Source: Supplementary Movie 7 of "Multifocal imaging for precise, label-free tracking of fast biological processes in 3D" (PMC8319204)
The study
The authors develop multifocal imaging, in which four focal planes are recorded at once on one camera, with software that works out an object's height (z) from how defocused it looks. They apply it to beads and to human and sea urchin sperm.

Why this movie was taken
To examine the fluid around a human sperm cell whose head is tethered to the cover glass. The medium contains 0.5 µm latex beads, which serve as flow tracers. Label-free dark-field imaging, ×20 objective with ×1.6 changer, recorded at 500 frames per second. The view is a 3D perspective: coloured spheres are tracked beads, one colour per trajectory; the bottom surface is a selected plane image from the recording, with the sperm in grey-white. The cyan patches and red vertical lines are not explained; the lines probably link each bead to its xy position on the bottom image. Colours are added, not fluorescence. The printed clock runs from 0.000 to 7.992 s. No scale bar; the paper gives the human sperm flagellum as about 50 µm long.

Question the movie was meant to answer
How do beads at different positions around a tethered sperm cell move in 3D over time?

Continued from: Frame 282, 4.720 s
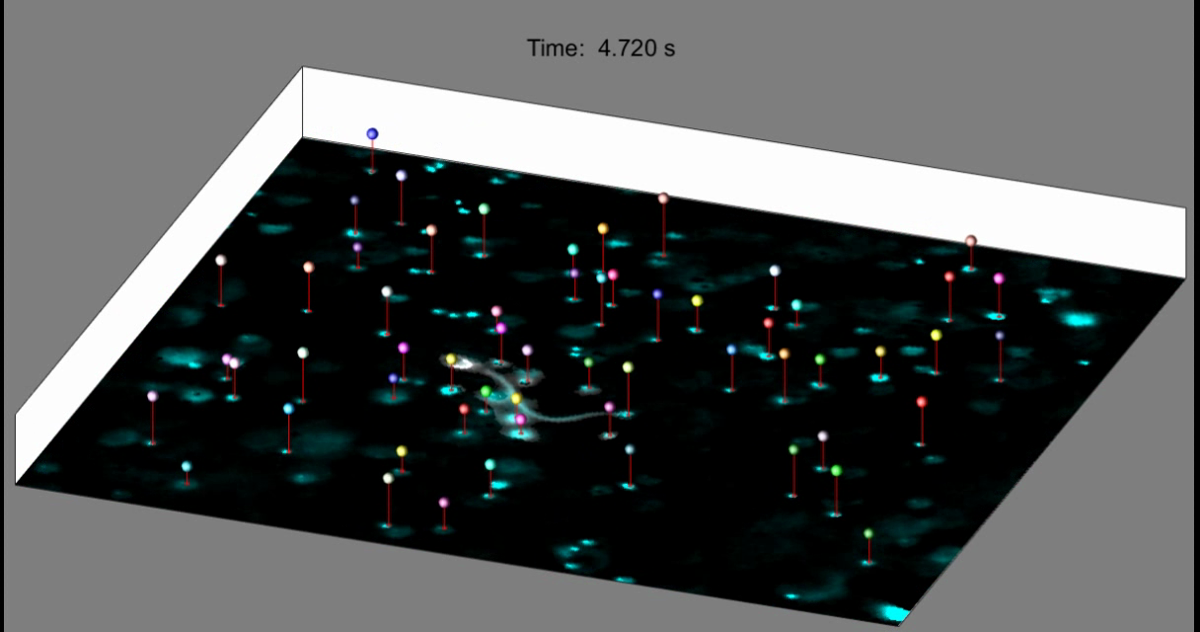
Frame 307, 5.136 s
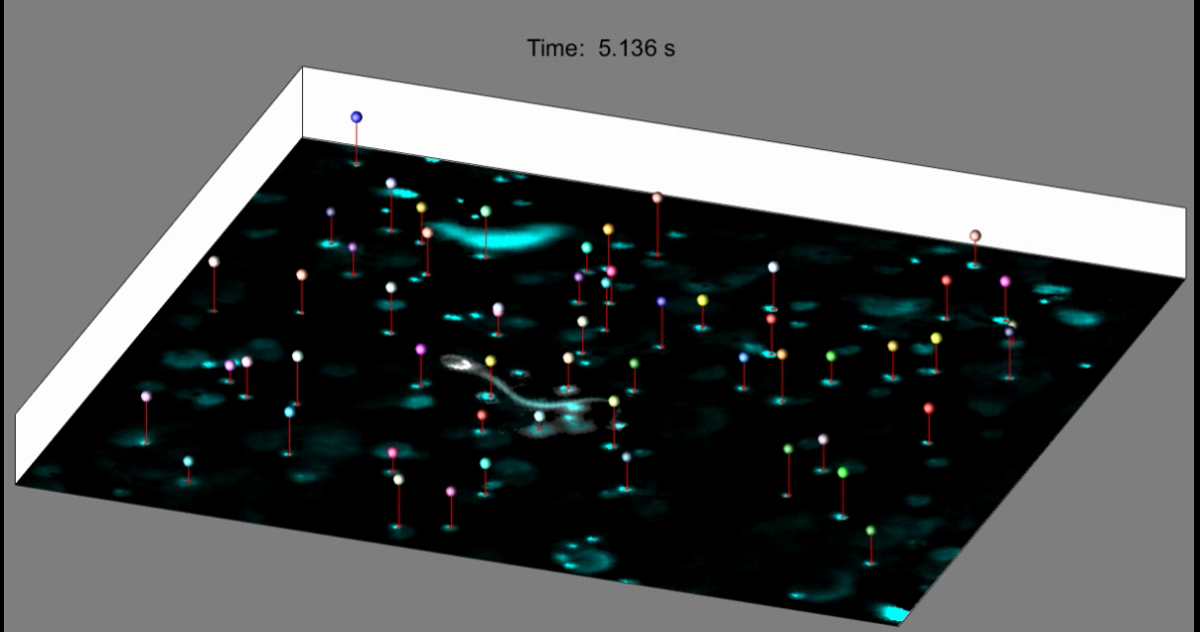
The beating flagellum is shearing the water along its flank, so beads that start level are pulled apart. Of two low beads beside mid-shaft, the one nearer the shaft runs well ahead toward the tip before its track ends. The other loses its track, and a new track close by, probably the same bead, has barely advanced. It lies farther out and reads nearer the glass, so distance and wall drag could both hold it back.

The opposite flank shows the same fall-off: a bead near the shaft moves steadily tipward, while one farther out hardly shifts. A bead standing just beside the head, not over it, moves past the neck to the proximal shaft and edges closer to it, and others follow toward the head, renewing the stream.

Near the tip, one bead continues outward while another crosses the flagellum's line sideways without obvious height loss. Beads off to one side now drift in mixed directions, which gives no support to a return flow.

The same beat shapes recur. The distant arc flashes repeatedly as nearby beads move away, again fitting a second beating sperm.

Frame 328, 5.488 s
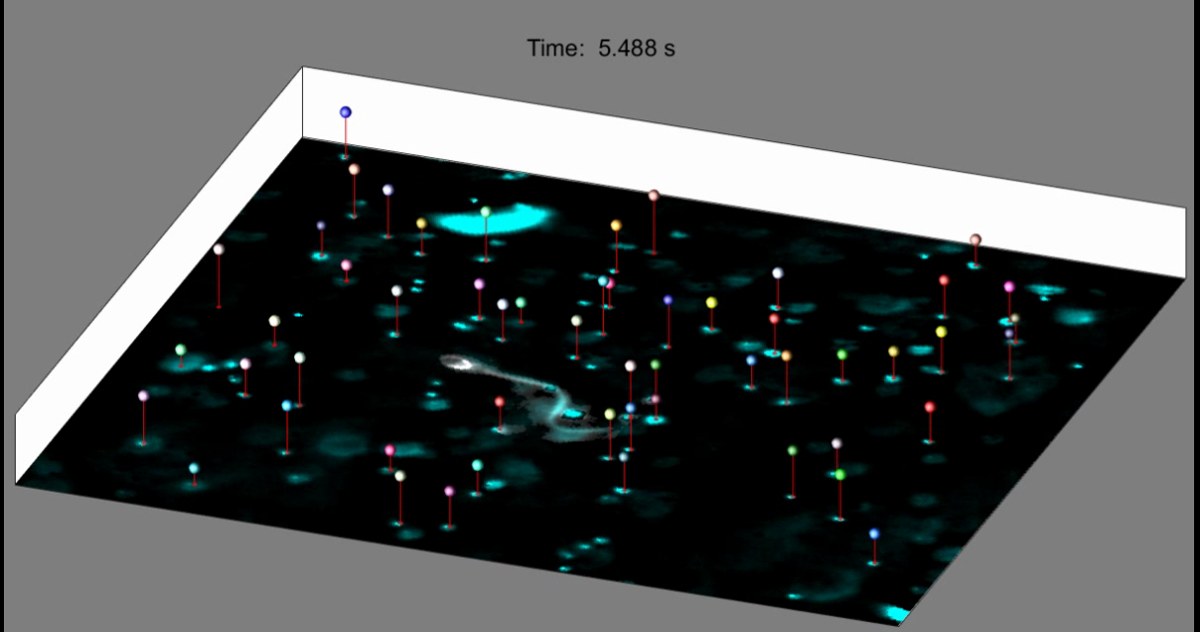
The beating flagellum again takes a bead from the slow water near the anchor and accelerates it along the shaft. The bead that came past the side of the head moves tipward from the proximal shaft at an almost constant height of about 5 µm, closing sideways toward the shaft as it goes. Its track then ends, and a bright spot close by, probably the same particle, runs on through the mid-shaft bend to the tip's level at roughly 70 µm/s, more than twice its earlier speed. Height does not explain the gain. The bead's approach to the shaft and the larger strokes farther along could both contribute, and they cannot be separated here.

On one flank, a bead, probably one particle under changing tracks, travels evenly to the tip's level, while the bead on the opposite flank creeps forward and stalls. Past the tip, one bead continues outward, but two neighbours drift sideways and slightly lower, so the outflow still splits in three dimensions.

The beat keeps its range of bends. The distant arc fades and returns as a bright band, again fitting a second sperm.

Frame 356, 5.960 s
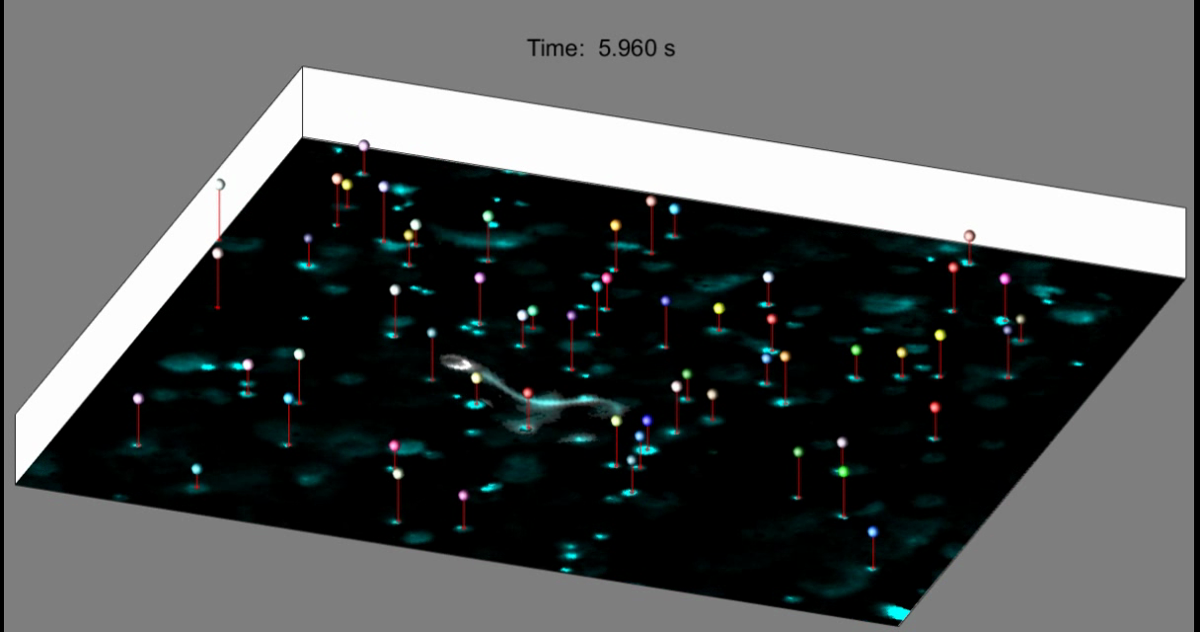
The beating flagellum pushes its stream off the tip, where the flow fans out and decays. The bright spot at the mid-shaft bend probably becomes the bead tracked at the tip by about 5.58 s. That bead then slows, moves outward and reads lower, so its outflow tilts toward the glass. Three beads farther out still recede; the one starting closest to the flagellum slows most clearly, as expected of a local push spread by viscosity.

Near the anchor, a low bead, probably one particle through a broken track, moves steadily tipward beside the proximal shaft. A newly tracked bead, closer to the head in plan but higher, barely moves. So the stream is probably shallow here, although the head's weak stirring could also explain it. A bead beside mid-shaft keeps gliding tipward, while one across the shaft stays nearly level with its start.

The beat cycles through its deep bend and straighter shapes, so the pump runs unchanged. The distant arc dims and flashes again, still fitting a second sperm.

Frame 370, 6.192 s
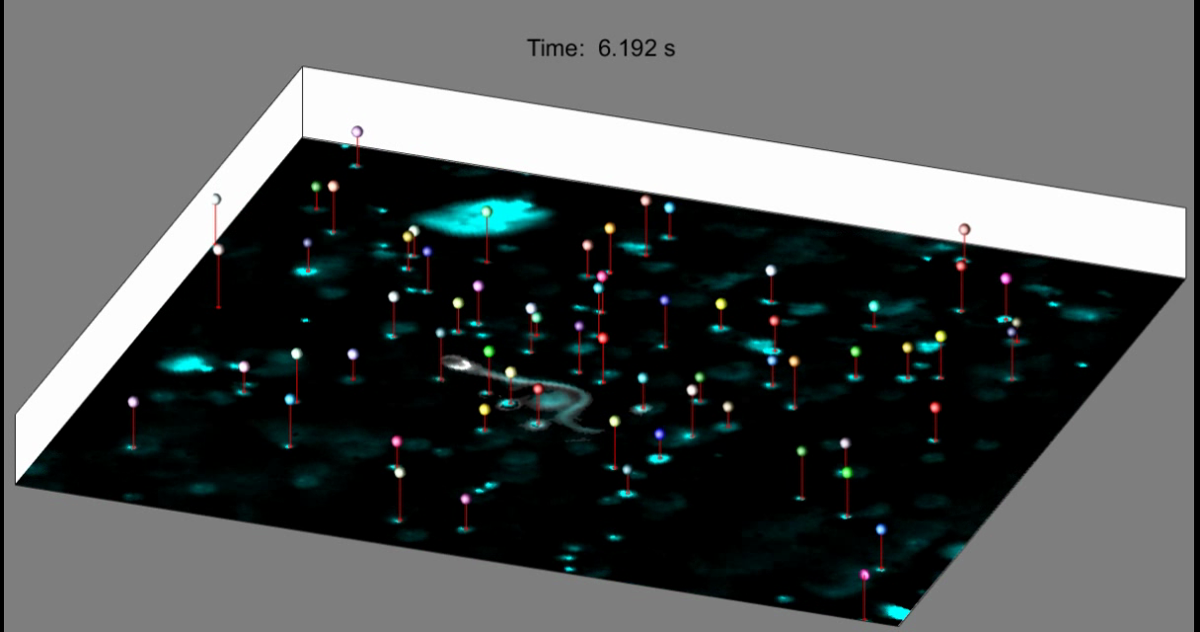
The beating flagellum moves nearby water in two ways, a swing with each stroke and a smaller net push toward the tip. The bead beside mid-shaft slips back whenever the flagellum takes its deep bend and runs forward in the straighter shapes, repeating about every 48 ms, once per beat. When the deep bend returns 0.2 s later, the bead sits about 3 µm nearer the tip. This fits a travelling bend wave that leaves a net gain after its back-and-forth motion.

The bead beside the proximal shaft gains speed as it advances at little-changed height, while also edging in toward the shaft. A newly tracked bead, which only appears to cross the head in this oblique view, moves tipward about 8 µm above the glass and some 10 µm off the proximal flank, likewise drawing nearer. Another, lower and farther out, only creeps.

At the distal flank, a bead, probably one particle through a track change, is swept rapidly outward and then stalls. The bead that seems to sit at the tip hardly moves, but it stands well off the tip's side and about 10 µm up, probably clear of the strongest outflow. The distant arc flashes, then broadens, still fitting a second sperm.

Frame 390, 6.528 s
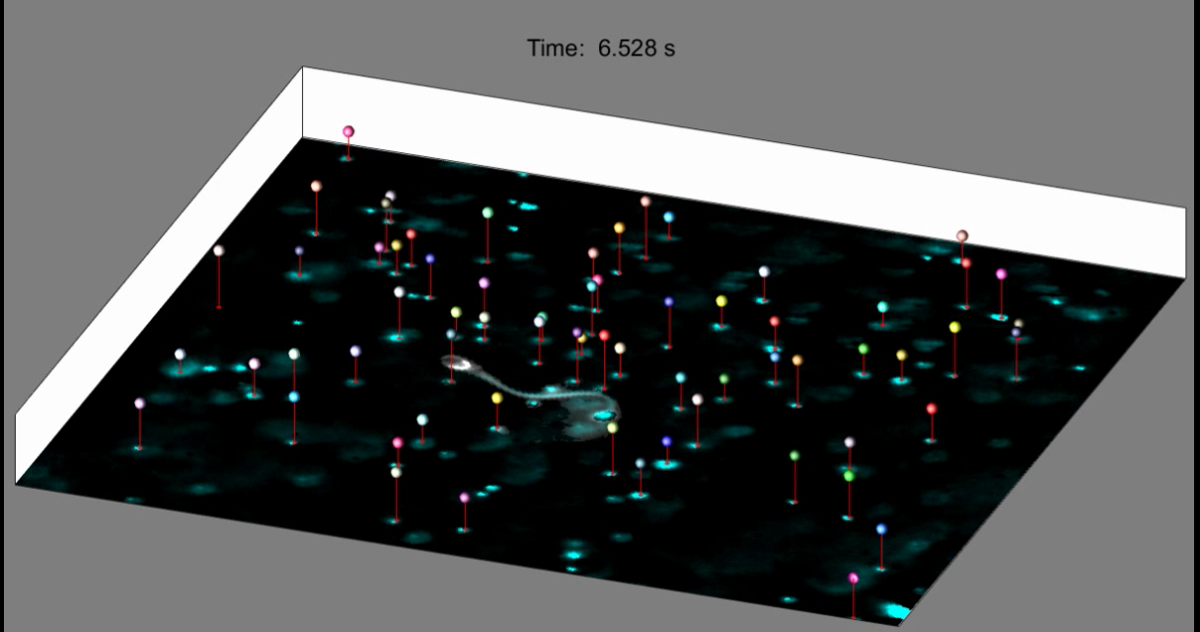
The beating flagellum sweeps another bead into its distal bend, and beads nearer the shaft's fast lane again outrun their neighbours. The bead that was beside the proximal shaft moves steadily to mid-shaft and speeds up until its track ends by 6.48 s. A bright spot farther along, and then in the distal bend, is probably the same particle, apparently overtaking the bead that swung with the strokes, now under a new track. Track loss there leaves the identities uncertain.

A bead off the flank of the proximal half creeps forward, then nearly stops during the deep bend before its track is lost, consistent with weaker transport away from the shaft and stroke-by-stroke swing.

The outflow remains uneven. One bead beyond the tip travels well outward and two move less, while another on the distal flank hardly advances. The high bead that seems to sit at the tip is really about 20 µm off the axis, so its slow drift mainly reports distance. The same beat shapes recur, so the pump continues. The distant arc again disappears and returns, still fitting a second sperm.

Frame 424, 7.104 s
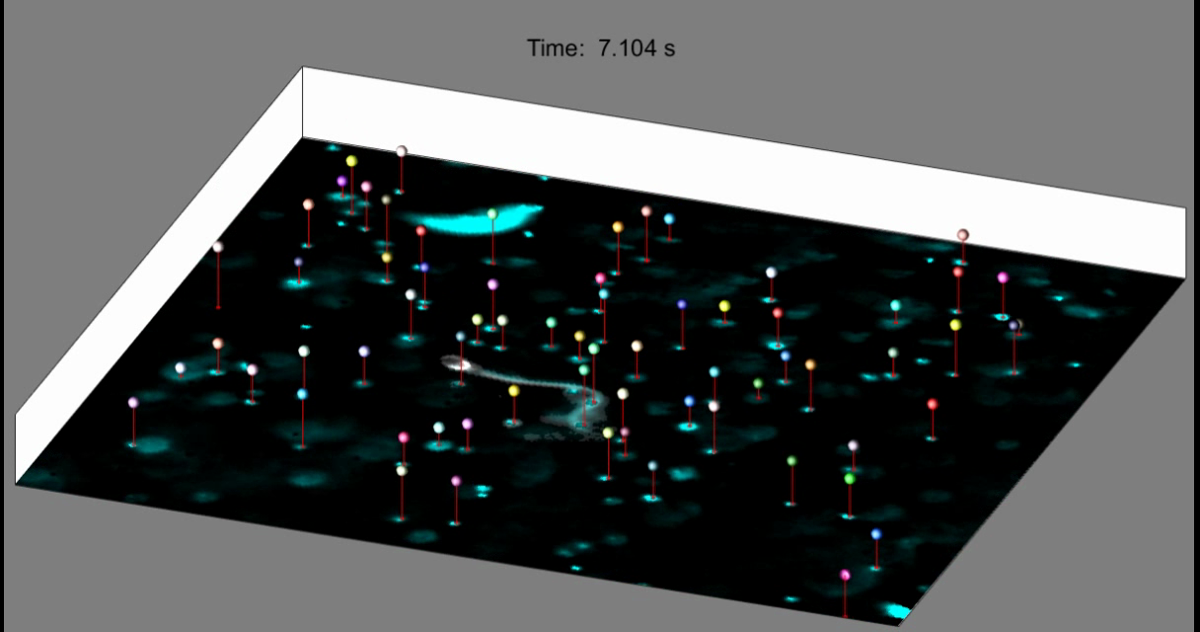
The beating flagellum throws another bead off its tip, but two others linger beside its distal part, so the fast lane is not uniform. The bright spot in the distal bend is probably the bead tracked just past the tip by 6.63 s. That bead continues well outward and slows most clearly at the end, again showing local thrust spread by viscosity.

Two beads newly tracked by 6.92 s stay almost level through 7.10 s while the flagellum folds and opens. They may sit above its strongest push or where inward and outward flows nearly cancel, though tracks beside the bright shaft may be unreliable.

Nearer the anchor, transport remains slow: a high bead creeps past the head. Another, out to the side at mid-shaft level, advances only a little while being drawn several micrometres inward. On the opposite flank, one of two neighbours jumps tipward while the other barely moves; its track then ends, so net transport and stroke swing cannot be separated.

The distant arc flashes several times, still fitting a second sperm.

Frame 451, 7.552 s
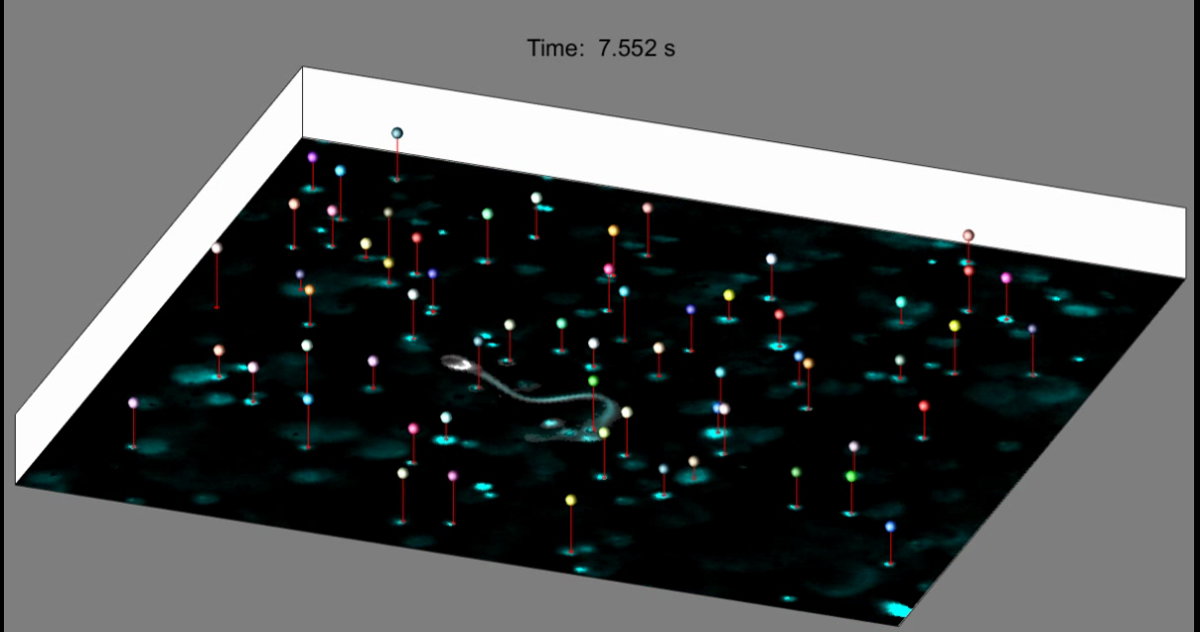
The beating flagellum keeps pumping, but transport differs sharply between beads that look close together in plan view. The bead out at the edge of the mid-shaft's swing loses its track, and a bright spot there, probably the same bead, advances in steps toward the tip. It gains ground, nearly pauses through changing bends, then moves on as the flagellum reaches a broad S. The last step may again mix net transport with stroke swing.

One of the two beads lingering at the distal flagellum, probably the same through a colour change, still stays almost level and reads well above the glass. This favours a position above the strongest push, though the tracker may be catching the flagellum itself.

The anchored head still stirs weakly: a bead creeps tipward past the neck. Beyond the tip, one low bead continues outward toward a slower, higher neighbour, while another drifts sideways, so the outflow still fans out.

In the far corner, beads move steadily away as the distant arc fades and flashes, again fitting a second sperm's own pumping.

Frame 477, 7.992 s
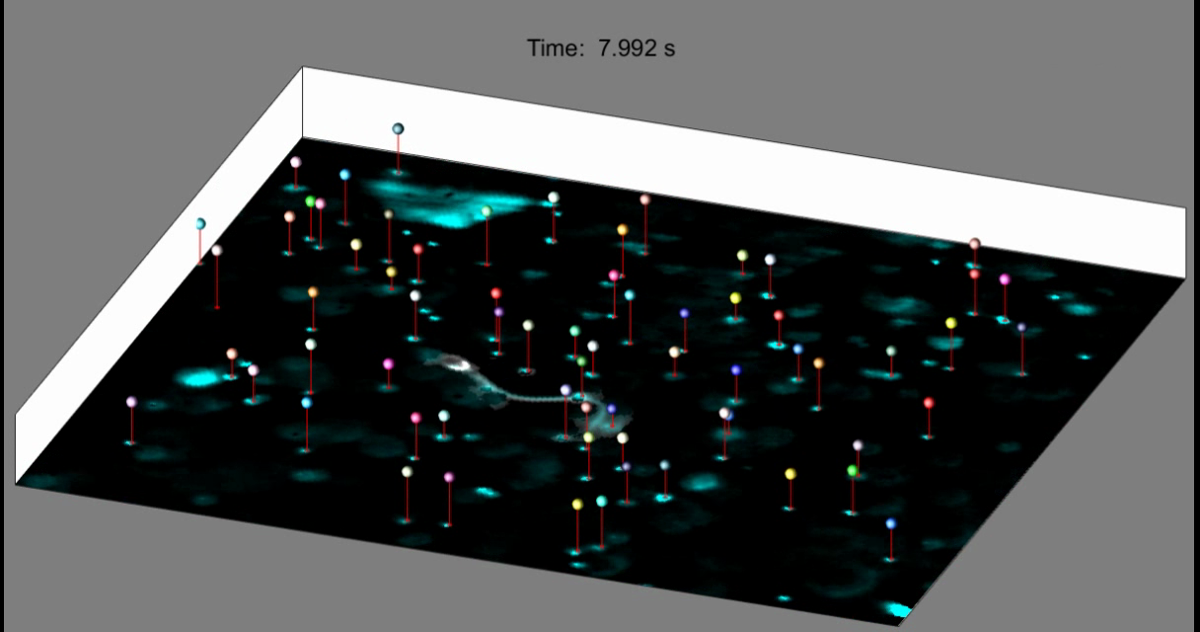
The beating flagellum briefly stops and then restarts. From about 7.82 to 7.91 s, close to two beat periods, the shaft holds one smooth arc in successive samples while the head stays fixed; it unbends by 7.93 s and the folded and S shapes return to the end. The far patch keeps flickering meanwhile, so the recording has not frozen. A momentary failure of bend initiation, or the distal flagellum catching on something, could explain it; the blurred distal part cannot tell which.

Before the stop, a bright spot beside the proximal half rides tipward to the distal shaft, where it gains a track. This bead hardly advances during the arrest and moves on soon after beating resumes, as expected in a viscous fluid with no coasting, although this is a single bead.

Upstream, a bead keeps drifting toward the head. Near the neck, one bead creeps tipward, then stalls before its track ends, and a bead across the proximal shaft drifts tipward. At the distal flagellum two newly tracked objects stay almost level, either slow beads or the flagellum itself. Off the tip's side, a high bead slips slightly headward and another moves lower, while one farther out still recedes. The distant patch flashes repeatedly, so a second sperm probably adds its own flow.

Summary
A human sperm anchored by its head beats without swimming, so its flagellum works as a small viscous pump. From other work, dynein-driven sliding in the axoneme, powered by ATP, makes bends that travel toward the tip, about 20 times per second in tethered human sperm (PMC5680276). Here bends run from head to tip at about 21 beats per second almost throughout, with one brief arrest near 7.82–7.91 s, after which the beat restarts.

Water drifts in ahead of and beside the head at roughly 5 µm/s, creeps past the neck, and leaves near the tip, where it spreads and slows. Beads closest to the shaft, often followed through broken tracks, ride it at about 65–75 µm/s (0.31–0.51, 1.15–1.36, 4.34–4.53, 5.37–5.59 s), taking the flagellum as 50 µm. Near 6.0–6.2 s a bead swings back and forth once per beat yet gains ground tipward. Many distant beads hardly move, as expected when viscous flow fades with distance. A probable second sperm near the far edge complicates the surrounding flow.

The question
The movie answers this largely. Beads ahead of the head move toward it (0.75, 3.90 s). Those near the neck creep, those beside the shaft move quickly tipward and are drawn in from the sides (1.36, 2.83, 5.49 s), and those past the tip move outward, fan to both sides and slow (3.54, 5.96 s). Motion is three-dimensional: pooled over the movie, tracked beads near the shaft rise slightly, and those just beyond the tip sink at about 2 µm/s. Remote beads mostly stay put or drift slowly.

The qualitative map is clear, and the beat rate is resolved. Absolute speeds are approximate without a scale bar, tracks break near the flagellum, and within-stroke paths are coarse at about three samples per beat. No headward return flow stands out among beads to the sides, though a thin one could be missed. The short arrest is the only non-beating comparison, and the probable second sperm cannot be isolated.

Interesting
1. The beat stops for about two cycles and resumes (7.82–7.93 s), and the one bead followed at the distal shaft stalls with it. A lapse in bend initiation or a snag of the distal flagellum could cause this. Sure of the arrest, unsure of its cause and of how general the bead's response is. Test: record longer at the full 500 frames per second with calcium imaging, and average bead motion over many arrests.

2. Beads speed up along the shaft at nearly steady height while closing on it sideways (2.38–2.83, 5.14–5.49 s). Nearness to the shaft and larger distal strokes could both set local pumping. Moderately sure, since identities are partly inferred. Test: compare beads at matched distances from the shaft with a Stokes-flow model including the glass.

3. Beads near the tip diverge, some crossing sideways or sinking (3.54, 5.96 s). An out-of-plane or asymmetric beat could stir the fluid and perhaps change which dissolved cues reach the cell. Fairly sure of the divergence, unsure of its cause. Test: reconstruct the 3D beat and vary height above the glass.

4. The far patch flickers throughout among arc, band and filament, with a weak rhythm near 22–23 per second, and nearby beads stream away from it at up to about 10 µm/s. Some move toward the region upstream of the first cell, so part of the inflow there could be the second cell's. Probably a second beating sperm. Test: refocus on it, then compare flow with it removed or immobilised.

